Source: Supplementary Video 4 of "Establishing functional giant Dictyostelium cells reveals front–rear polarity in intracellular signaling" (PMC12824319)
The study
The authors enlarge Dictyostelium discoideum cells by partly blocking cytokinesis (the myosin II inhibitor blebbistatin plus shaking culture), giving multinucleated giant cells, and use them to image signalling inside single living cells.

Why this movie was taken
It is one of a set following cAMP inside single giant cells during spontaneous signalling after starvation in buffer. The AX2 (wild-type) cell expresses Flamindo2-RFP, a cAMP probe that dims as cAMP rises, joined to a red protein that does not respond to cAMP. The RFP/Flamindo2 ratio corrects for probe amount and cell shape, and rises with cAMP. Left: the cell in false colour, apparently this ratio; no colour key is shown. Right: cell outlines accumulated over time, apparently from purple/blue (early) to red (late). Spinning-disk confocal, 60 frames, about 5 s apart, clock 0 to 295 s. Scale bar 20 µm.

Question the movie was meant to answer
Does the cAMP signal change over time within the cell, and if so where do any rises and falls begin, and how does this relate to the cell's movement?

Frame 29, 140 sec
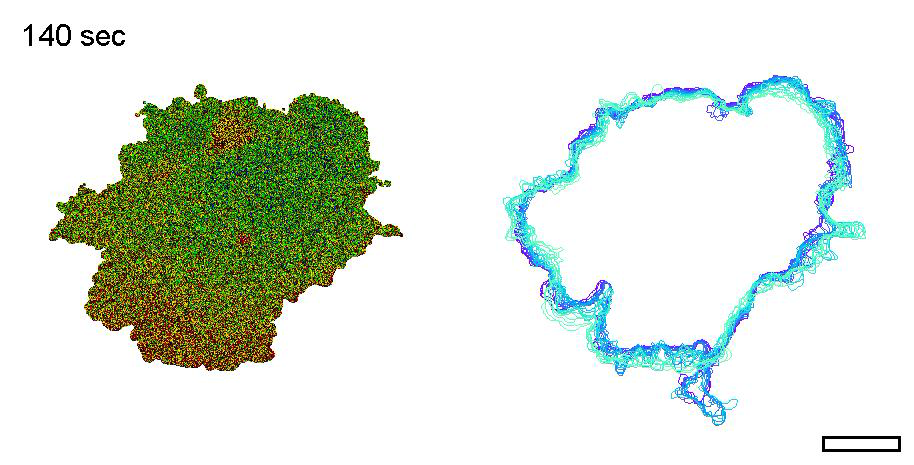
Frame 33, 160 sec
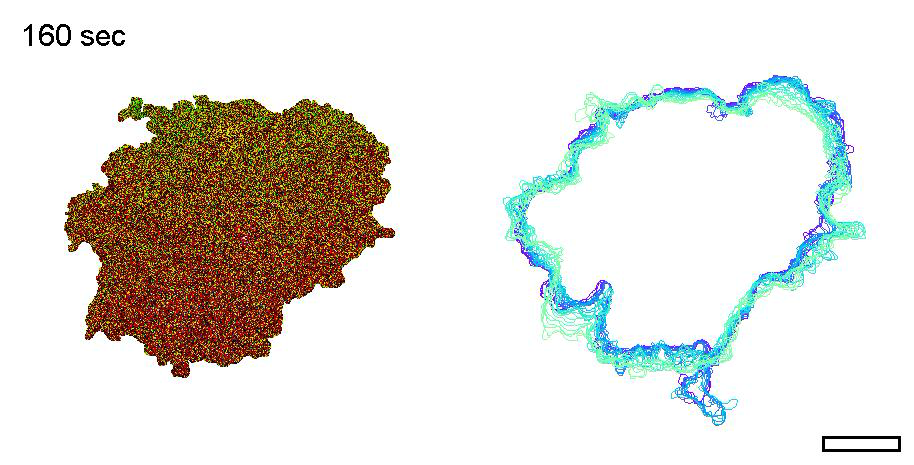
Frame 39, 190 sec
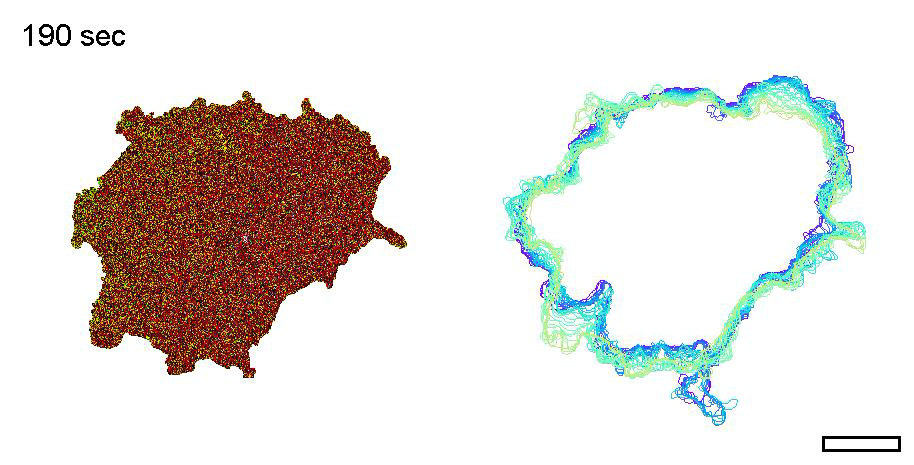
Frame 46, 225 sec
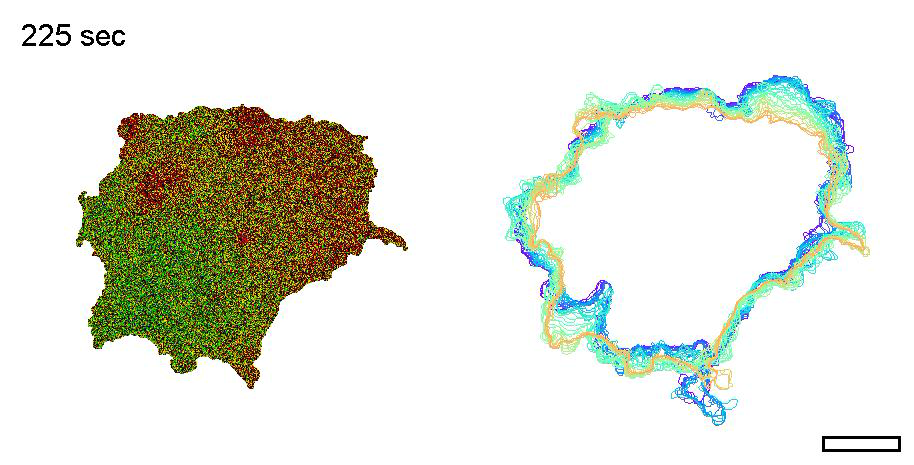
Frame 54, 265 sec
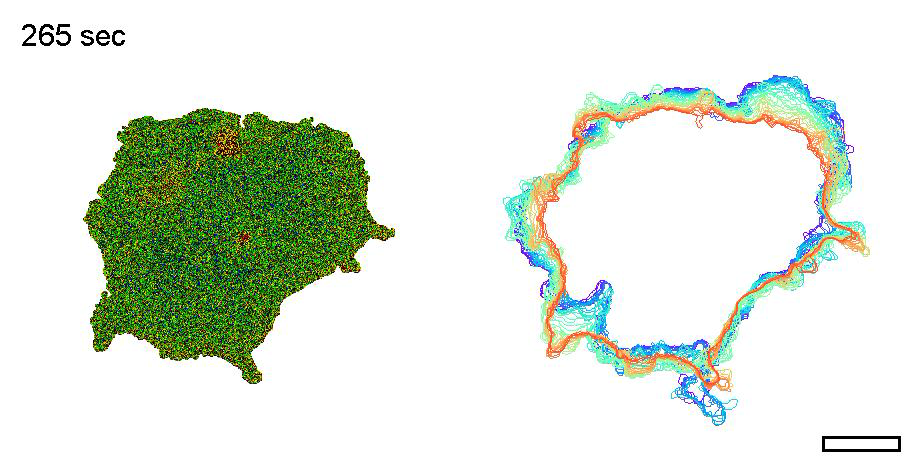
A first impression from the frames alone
Amoeba-sized pockets run late through the pulse, suggesting separate compartments or attached normal-sized cells. Seen: at 150-165 s the upper-left projection and upper margin still read low while most of the cell is high. At 225-250 s the upper-left corner, the interior patch and the pocket beside the upper spot stay high with fairly sharp edges while the cytoplasm beside them is near rest. They fade by about 260 s, leaving a trace in the interior patch. A late rise is clear for the corner and upper margin and weaker for the interior patch. Known: free cAMP should leave an open 10 µm region in about a second or less, so a high patch lasting over 20 s needs a barrier, a local source or strong hindrance. Inference: the pockets are about as large as ordinary amoebae, so some may be small cells pressed against, over or under the giant cell, relaying its pulse late. The channel that opens at 265-275 s lies along one edge of the upper pocket, as a boundary between cells or lobes would. Lobes joined by narrow necks, or cytoplasm partitioned by organelles, are the main alternatives. If they are one cytoplasm, cAMP is held in domains within a single cell.

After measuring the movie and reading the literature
Cell-sized pockets lose their signal late
In one giant amoeba, four sharply bounded pockets about the size of ordinary amoebae (in three of its four recorded cAMP pulses) stayed high 13-37 seconds longer than the cytoplasm around them; they may be small neighbouring cells, but nothing in the data tests that directly.

What the pockets are is untested. A membrane label, z-stack, raw channels or bleaching would be needed, and none can be run on colour-coded movies. The one timing test available, a late rise, came out against independent cells: 0 of 4 fitted pockets.

What is seen: the cAMP pulse sweeps up from the lower edge at about 135-160 s and falls from the lower left at about 212-235 s. Three regions stay behind on the fall: the upper-left corner, an interior patch and a pocket beside the upper spot. Two could be fitted. Half-fall comes 16 and 19 s after their surroundings, while 120 random regions never lag by more than 2.3 s. A constant background offset does not explain this: the pockets sit above the level that the same surroundings gave on the rise, and the low-signal upper spot shows no such hysteresis. A gap changing size is not excluded.

Two parts of the first reading fail. The fitted pockets are prolonged, not late on the rise (149 against 151 s; 159 against 158 s). The 'channel' at 265-275 s is no new boundary: Supplementary Fig. 10a shows that spot as a blank hole from time zero.

Repeats: in the same cell, a central patch falls 37 s late in the third pulse and 13 s late in the fourth; the second pulse shows no interior patch. That makes four fitted pockets in three of four pulses of one cell. A second giant, in Video 8, shows one similar pocket by eye; earlier it looked like a separate small object at the cell's edge.

With the authors' apparent diffusion coefficients an open 5 um pocket would mix in a fraction of a second, so some barrier is likely (inference). Small cells lodged in gaps or pressed against the giant are my best guess (58%): the pockets are amoeba-sized, border gaps, and isolated objects near the top are also still high at 225-230 s. But the giant's own upper right is high then too, none of the four was seen to move in or out, and the shared rise fits cut-off lobes of the same cell (30%).

The paper plots this without comment in the passages that I read: isolated late tiles lie where the pockets are (Supplementary Figs 10i,p and 11c,d). Its rise maps are mixed, with one nearby tile late in the fourth pulse and one early in the third. Main Fig. 4a, for Video 8, was not opened. The late tiles lie inside the grids used for decay direction; masking them is a check I did not run. That caution about one cell is the main value.

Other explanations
1) Thin lobes or cytoplasm of the same cell, cut off by narrow necks, gaps or vacuoles: about 30%. For: the rise coincides with adjacent cytoplasm in 4 of 4 fitted pockets; the pockets border gaps; the interior and central patches have fixed centroids during the fall; the paper reports large vesicles. Against: isolation must hold through the fall for up to 37 s although the rise was shared.
2) Low-signal or background artefact: about 8%. For: pockets contain sub-threshold gaps, the interior patch has a raised resting level, and the raw channels are not available. Against: a fixed bias gives no hysteresis, and the true low-signal spot shows none (0.014); at 225 s the interior patch (0.68) and upper pocket (0.71) exceed the spot (0.62). A gap changing size during the fall is not excluded.
3) cAMP held in domains of continuous cytoplasm: about 4%. Against: sharp edges, given the paper's own diffusion values.
The centre dot, which recurs near the image centre in Videos 4-7, is probably optical (inferred); it is far smaller than the Video 6 and 7 patches but overlaps their edge, and a region on it in Video 6 also fell late (374 s).

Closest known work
PMC12824319 (the source) is the only paper opened (keyword passages, supplements, two supplementary figures). Same: the same cell, with the pockets visible and plotted as late tiles; it also reports that normal and giant cells in one field pulse with the same ~7 min period. Different, and left as new: the remark that these tiles are sharply bounded amoeba-sized pockets with hysteresis against their surroundings, and that they may not belong to the cell's open cytoplasm. Seen only as search abstracts, not opened: PMC6478855, PMC6345914, PMC4938087, PMC10027319 (cAMP waves across cell populations); PMC4069001 (the Flamindo2 probe); PMC3994114, PMC6023465 (mammalian cAMP compartments). Four searches returned no report of late cAMP pockets in giant Dictyostelium; they match titles and abstracts only.

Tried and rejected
Late rise: 0 of 4 fitted pockets, all within the null range. Channel opening as a new cell boundary: rejected, the hole is there from 0 s in Fig. 10a. Displayed brightness as a proxy for fluorescence: unusable, it follows the colour table. Corner lag and Video 5 upper-left lag: fits failed, so neither counts for or against. Fixed background bias: rejected by hysteresis with the upper spot as negative control.

